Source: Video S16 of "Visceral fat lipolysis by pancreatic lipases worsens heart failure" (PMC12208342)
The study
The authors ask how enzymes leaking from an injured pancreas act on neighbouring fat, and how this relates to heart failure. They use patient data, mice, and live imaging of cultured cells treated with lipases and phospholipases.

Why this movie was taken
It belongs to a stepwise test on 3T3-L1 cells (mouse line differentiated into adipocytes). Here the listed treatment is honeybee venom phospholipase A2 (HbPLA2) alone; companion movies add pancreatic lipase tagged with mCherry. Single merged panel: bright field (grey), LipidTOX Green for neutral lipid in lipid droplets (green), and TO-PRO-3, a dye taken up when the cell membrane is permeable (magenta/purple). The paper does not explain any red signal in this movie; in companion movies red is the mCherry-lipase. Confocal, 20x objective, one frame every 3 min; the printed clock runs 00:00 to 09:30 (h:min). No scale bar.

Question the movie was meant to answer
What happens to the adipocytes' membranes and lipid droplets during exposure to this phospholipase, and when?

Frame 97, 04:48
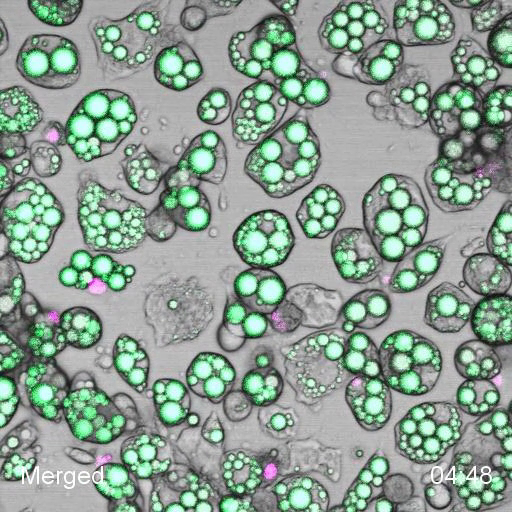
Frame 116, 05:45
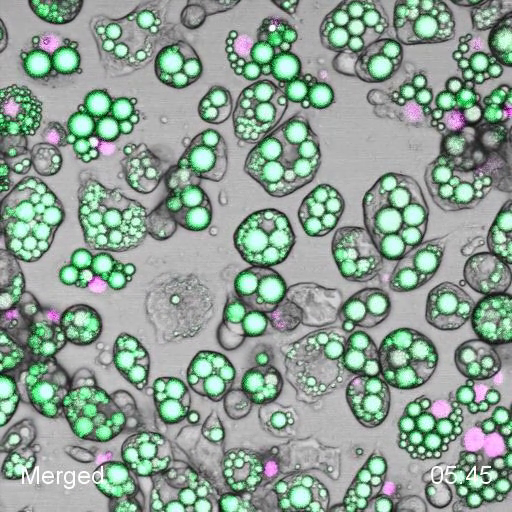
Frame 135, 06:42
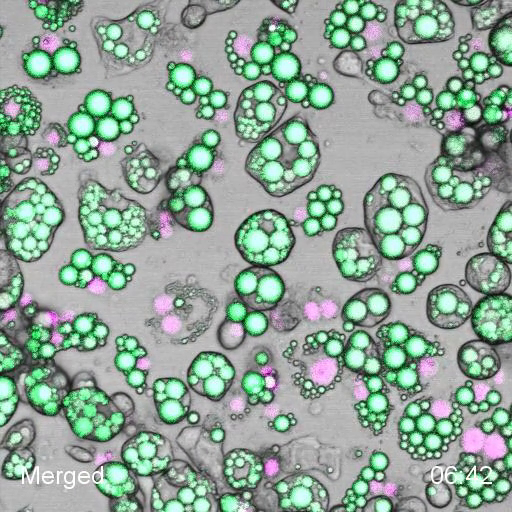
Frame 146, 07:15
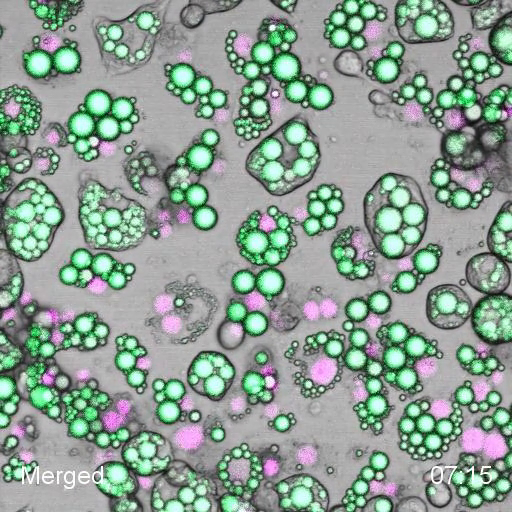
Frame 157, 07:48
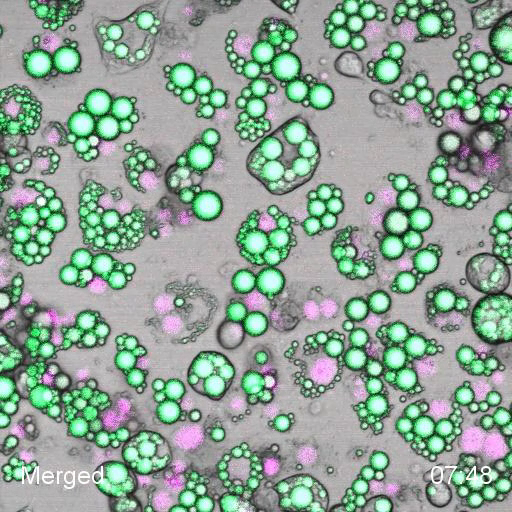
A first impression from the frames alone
The longest-exposed droplets do not fuse, while droplets exposed later do. Seen: the spindle cell's droplets are bare from 03:57 and still separate at 09:30, over five hours later. The upper-left pair, bare by about 05:42, fuses by 08:39, and the central pair, bare by about 07:03, fuses by 09:12. Exposure time alone therefore does not predict coalescence, which weakens a simple account of steady monolayer depletion by HbPLA2. Inference: droplet size, contact area, coat proteins, residual cytoskeleton or a late change in the medium may set the timing. The fusing pairs are large and similar in size, which suggests a testable size effect.

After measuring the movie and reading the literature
Exposed fat droplets fuse rarely, at irregular delays
In one movie of fat cells burst by a venom phospholipase, most exposed fat droplets stay separate, and the seven fusions found (one only probable) came about 0.5 to 4 hours after the cell burst, so the first-burst cell's failure to fuse is not exceptional.

When the venom phospholipase opens a fat cell, its droplets are left bare but mostly intact. The first reader noticed that the first cell to open keeps its droplets separate, while two cells opened later show pairs that fuse. All three cases are confirmed. The spindle cell opens at frame 80 (03:57) and its four large droplets keep the same radii, within 0.2 px, to the end. The upper-left pair becomes one droplet at frame 174, three hours after opening. The central pair becomes one at frame 183 (09:06, slightly earlier than stated), a little over two hours after opening. In five of five fitted pairs the merged radius matches conserved volume, so these are true fusions. Drift is small and no frames repeat.

The general contrast does not hold. A screen for abrupt changes found seven large fusions, one only probable. Delays after opening run from about half an hour to nearly four hours, and one fusing cell opened early, at frame 105. Meanwhile an undercounting census found 20 to 31 exposed touching pairs at a time, so most exposed pairs never fuse. One non-fusing cell is therefore unremarkable. That exposure time alone does not fix fusion time is supported by the spread of delays, not by the spindle cell. It does not argue against monolayer depletion, because fusion over a barrier is random in time, as in protein-free droplets. The mechanism here is untested.

Size is no clean answer: fusing droplets tend to be larger, but ranges overlap and some large pairs stay apart.

Six of seven fusions fall in frames 174-188 while the background reddens. This is only suggestive. On the available counts, one against six events has a probability near 0.07, the window was chosen afterwards, and early fusions were screened less sensitively. A proper hazard fit could not be run. Figure S17, with inactive mCherry-tagged lipase, looks by eye like the same field. I did not register the two, so the bath composition here remains uncertain.

Similar irregularity appears in four cells of the one other testable movie, under a different treatment: of three cells dead from the start, two merge their droplets and one does not. The paper reports no fusion in the passages read, and Figure 7C stops at 6 h, before any large fusion. I judge this real but ordinary: slow, chance-driven coalescence, counted in one field.

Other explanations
(1) Size or contact geometry sets fusion: about 15%. FOR: fusing radii 10.6-14.7 px in 5 fitted pairs vs 9.3-11.6 in the spindle. AGAINST: ranges overlap; the pair at x315 y200 looks no larger than spindle droplets, by eye; the lower central pair (9.9 and 11.8 px, bare by about frame 130) stays apart, as does the large four-droplet cluster near x95 y110 opened at about frame 112.
(2) A dish-wide late change (red bath signal, drying, accumulated hydrolysis products): about 12%. FOR: red minus green in empty background goes from -11 (frame 147) to +30 (frame 189) alongside 6 of 7 events. AGAINST: first fusion (frame 152) precedes most of the rise; the grouping is not significant on my counts; spindle radii do not change, so no sign of compression.
(3) Residual coat proteins or cytoskeleton differ between cells: about 5%, untested. The paper's blots show perilipin-1 released to the supernatant, which argues against a lasting perilipin coat.
(4) A fixed exposure time sets fusion: under 2%, given 0.5 to 4 h; a per-droplet chance rule remains possible.
(5) Overlap or splice artefact: under 1% for the 5 fitted pairs.

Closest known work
PMC12692553 (opened at passages), nearest: protein-free submicrometre droplets coalesce over a composition-dependent barrier (53 kJ/mol at 35% DOPE, 32 at 50%). Same: barrier-limited fusion of touching droplets. Different: no phospholipase, no cells, far smaller droplets. What is left as new: only the timing of 7 fusions after cell opening in one HbPLA2 movie. PMC10866454 (not opened; abstract): phosphatidylcholine supply prevents droplet coalescence in cells. PMC4755750 (not opened; abstract): CIDEA-driven fusion, a protein route. PMC12208342 (source, opened): no fusion reported in passages read. Four searches found no paper timing droplet fusion after phospholipase lysis of adipocytes; that is a thin search.

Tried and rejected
LoG fusion detector: mostly false positives, replaced by step-change montages judged by eye. Automatic lysis time: picked the fusion step at 4 of 6 known fused pairs. Automatic pair census: clear undercount, and the count of pairs with radius >=10 px falls from 10 to 5 between frames 151 and 181, partly through fusion, so size-specific rates were not used. Size threshold: rejected by overlapping counterexamples. Late-hazard claim: narrowed because the 1 vs 6 split is about 0.07 (0.12 without the probable event). Flattening under the coverslip: rejected, radii constant and volume conserved. Hazard model and S17 registration: not done.

